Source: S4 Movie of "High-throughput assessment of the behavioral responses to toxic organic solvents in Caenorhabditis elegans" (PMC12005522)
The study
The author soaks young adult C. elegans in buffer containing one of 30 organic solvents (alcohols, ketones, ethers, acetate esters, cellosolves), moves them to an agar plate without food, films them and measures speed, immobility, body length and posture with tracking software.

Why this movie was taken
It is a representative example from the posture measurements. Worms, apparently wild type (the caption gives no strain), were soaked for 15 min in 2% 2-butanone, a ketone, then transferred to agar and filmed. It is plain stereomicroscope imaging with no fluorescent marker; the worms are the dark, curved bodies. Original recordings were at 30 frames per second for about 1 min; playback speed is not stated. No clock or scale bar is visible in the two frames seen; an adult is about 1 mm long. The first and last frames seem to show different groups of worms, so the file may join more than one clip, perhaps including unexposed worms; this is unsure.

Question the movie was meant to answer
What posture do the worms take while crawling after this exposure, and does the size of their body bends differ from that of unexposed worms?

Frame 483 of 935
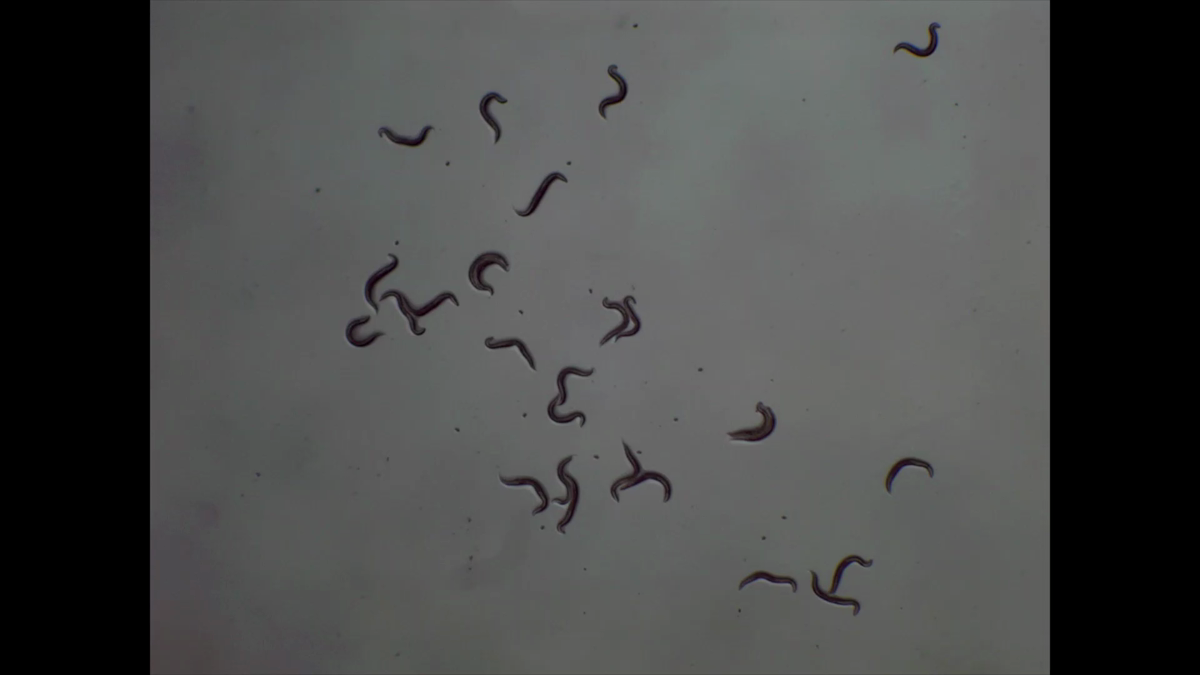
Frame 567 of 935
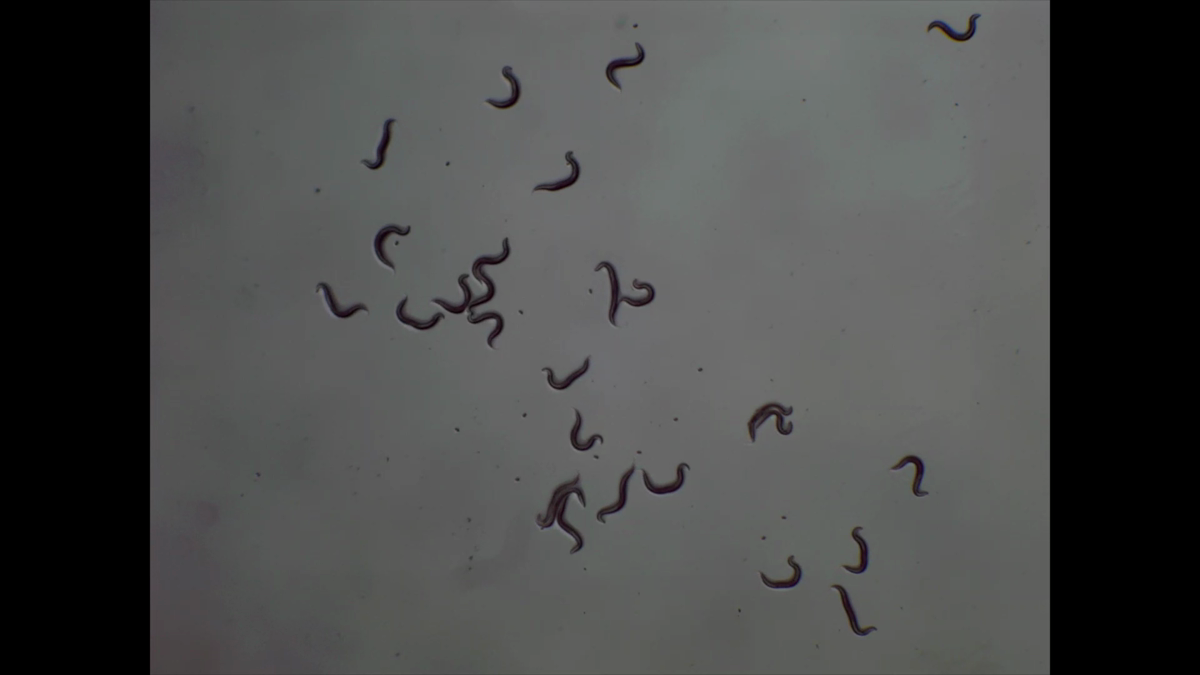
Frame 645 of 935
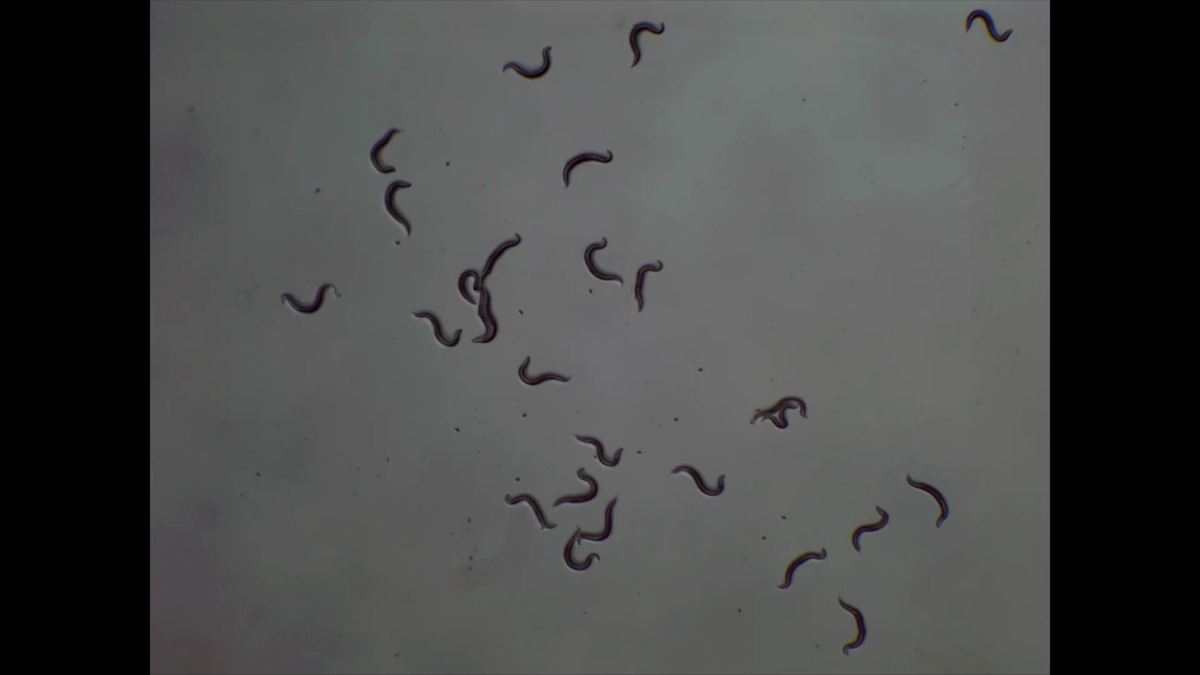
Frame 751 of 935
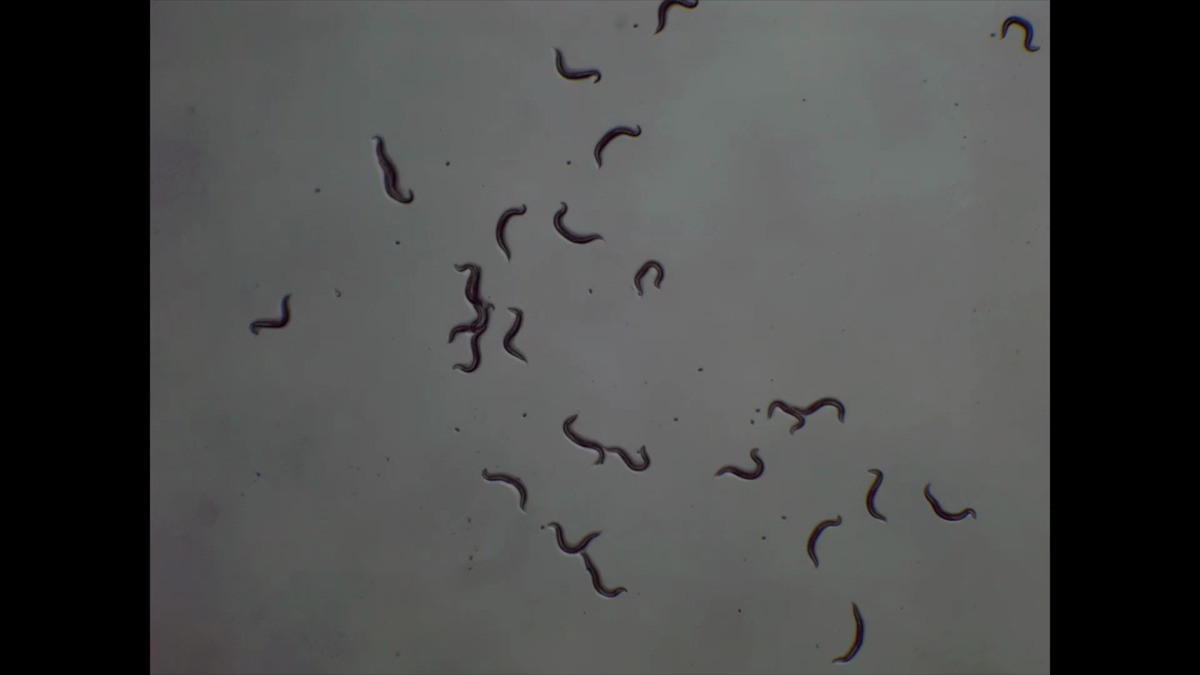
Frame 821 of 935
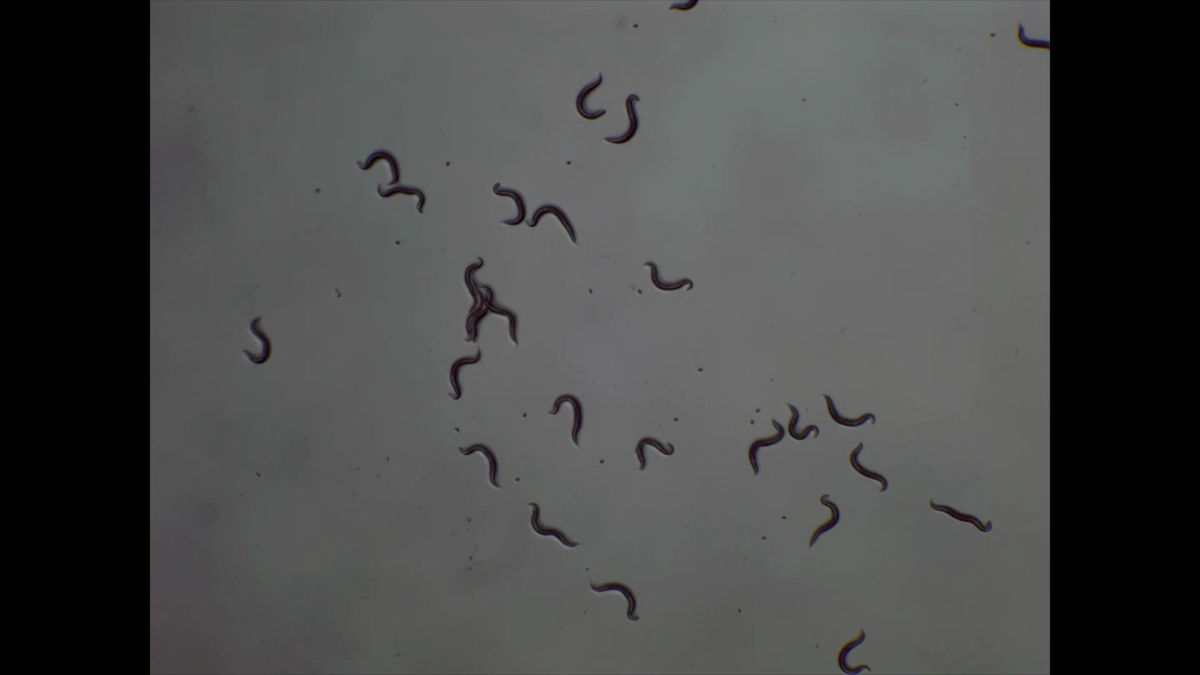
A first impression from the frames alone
Bends become longer but not sharper, so less than one wave fits on the body. The frames show many exposed adults as a single C or U that reverses sides, while controls hold S shapes of about one and a half waves. The notes find peak midbody curvature relative to length about unchanged. A simple gain in excitation would be expected to sharpen bends, so the change looks spatial. Worms in liquid also use longer waves, but faster and with lower curvature, so this slow, strongly curved gait does not match ordinary swimming or crawling. A mixed state, for example an incomplete return to crawling after immersion, is a speculative alternative.

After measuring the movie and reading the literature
Butanone stretches the worm's body wave
In this movie 17 of 18 worms soaked in 2% 2-butanone carried fewer waves behind the head than a typical control worm, while their midbody bends were no sharper, so the "larger bends" the paper reports reflect, in these clips, mainly a longer wave.

No test of cause was possible: there is one plate per condition, no mutant movie, and no recording of neurons, muscle or the liquid film. What follows is movement only.

A crawling worm passes bends from head to tail. The number of waves on the body depends on timing between neighbouring segments; the depth of each depends on local curvature. The paper measures the distance from body midpoint to the mean of the midline, which mixes the two. I separated them, using the buffer-soaked control in the same movie.

After 2% 2-butanone the trunk (15-85% of the body) carried 0.75 waves instead of 1.16. Counting each worm once, 17 of 18 lay below the control median and 14 of 18 below every control; one lay above all controls. The claim that less than one wave fits on the body is too strong: this holds for 9 of 18. The change starts behind the neck. The phase gradient at 5-25% of the body is unchanged, while from 25 to 50% it falls from 0.40 to 0.14 wave.

The first reader said the bends are not sharper. That is right for the midbody, where rendered worms suggest curvature may even fall. It is wrong for the head and tail, which bend more sharply, while the neck is flatter.

Tetrahydrofuran repeats the long wave in 24 of 26 worms, with midbody curvature unchanged. Isopropanol does the reverse: more waves and shallower bends. Modelled worms with exposed phase and control curvature more than reproduce the amplitude rise; exposed curvature with control phase does not. Fig 9, which draws deeper bends in about the same number, does not match these clips.

I favour altered trunk coordination with head timing kept. Against a purely temporal change, bend depth is redistributed with 2-butanone. Slip roughly doubles, so poor traction remains possible, although isopropanol plates show none. Slower control worms carry more waves, which speaks against slowing as the cause, but within the butanone group slower tracks carry fewer. Body shortening accompanies the effect without predicting it among exposed worms.

The paper reports amplitude, and its absence in tax-4, but I found no wavelength. Longer waves are known from swimming, so this is a new case of a known kind. The useful next step is to measure wavelength and curvature separately in the existing wild-type and tax-4 recordings.

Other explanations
1. General gain in bend depth, as Fig 9 draws. About 3% for these clips: midbody not sharper, and curvature alone does not raise the modelled amplitude. Head and tail sharpening with 2-butanone speaks for a local gain.
2. Low traction or a changed liquid film. About 17%. For: sideways slip 0.11 to 0.21 (2-butanone) and 0.10 to 0.16 (tetrahydrofuran). Against: isopropanol worms, handled alike, have slip 0.10 and shorter waves; lower external resistance is reported to raise frequency, here it falls. Having few waves may itself cause slip (inference). Film never measured.
3. Incomplete return from swimming. About 10%. For: swimming waves are longer. Against: controls were soaked in buffer; swimming is faster and less curved. If the midbody is really shallower with 2-butanone, the curvature argument weakens.
4. Short, stiff or contracted body. About 12%. For: length falls 12%, and the paper reports shrinkage with both solvents. Against: no relation to length within exposed tracks (r=-0.09, 0.11); wavelength grows in pixels. Stiffness not measured.
5. Slowing alone. About 2%: slower controls carry more waves (r=-0.70, -0.56, -0.68), but the butanone group shows the opposite sign (+0.44).
6. Tracking artefact. About 1%: rendered worms and the isopropanol result.

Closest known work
Nearest opened: PMC4277086 (passages). Same: wavelength can vary threefold and is longer in swimming. Differs: there it follows the medium and comes with higher frequency and lower curvature; here the worms are on agar and slower. New: the long trunk wave after solvent, with normal head phase.
PMC12005522 (source, opened): same movies, amplitude only; wave length not separated from bend depth.
PMC12520774 (opened by keyword, no match): flp-15 mutants have larger bend amplitude; no wavelength passage found.
Not opened, search openings only: PMC2430527 (mixed swim-crawl movement among posts); PMC3969370 and PMC5813177 (ethanol; TAX-2/TAX-4 and ethanol tolerance); PMC7986531 and PMC8560089 (motor rhythm and inhibition).

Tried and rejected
- Whole-body "less than one wave": narrowed, only 9 of 18 worms.
- "Midbody curvature unchanged" as an exact claim: narrowed to "not sharper", since the correction suggests a fall with 2-butanone.
- Slowing, body length and recovery within the clip as predictors: slowing has the wrong sign in controls, length r=-0.09, start frame r=0.19, p=0.31.
- Left-right bias: p=0.06 for 2-butanone, p=0.02 for tetrahydrofuran; not pursued.
- Wave coherence is lower in exposed worms (0.94 vs 0.90, p=9e-4); result holds in tracks above 0.85.
- Nine literature searches found no solvent wavelength study; they match titles and abstracts only, so mutant work outside this set is unchecked.
- Corrected from the first draft: figure call numbers, and "alcohol" narrowed to isopropanol.

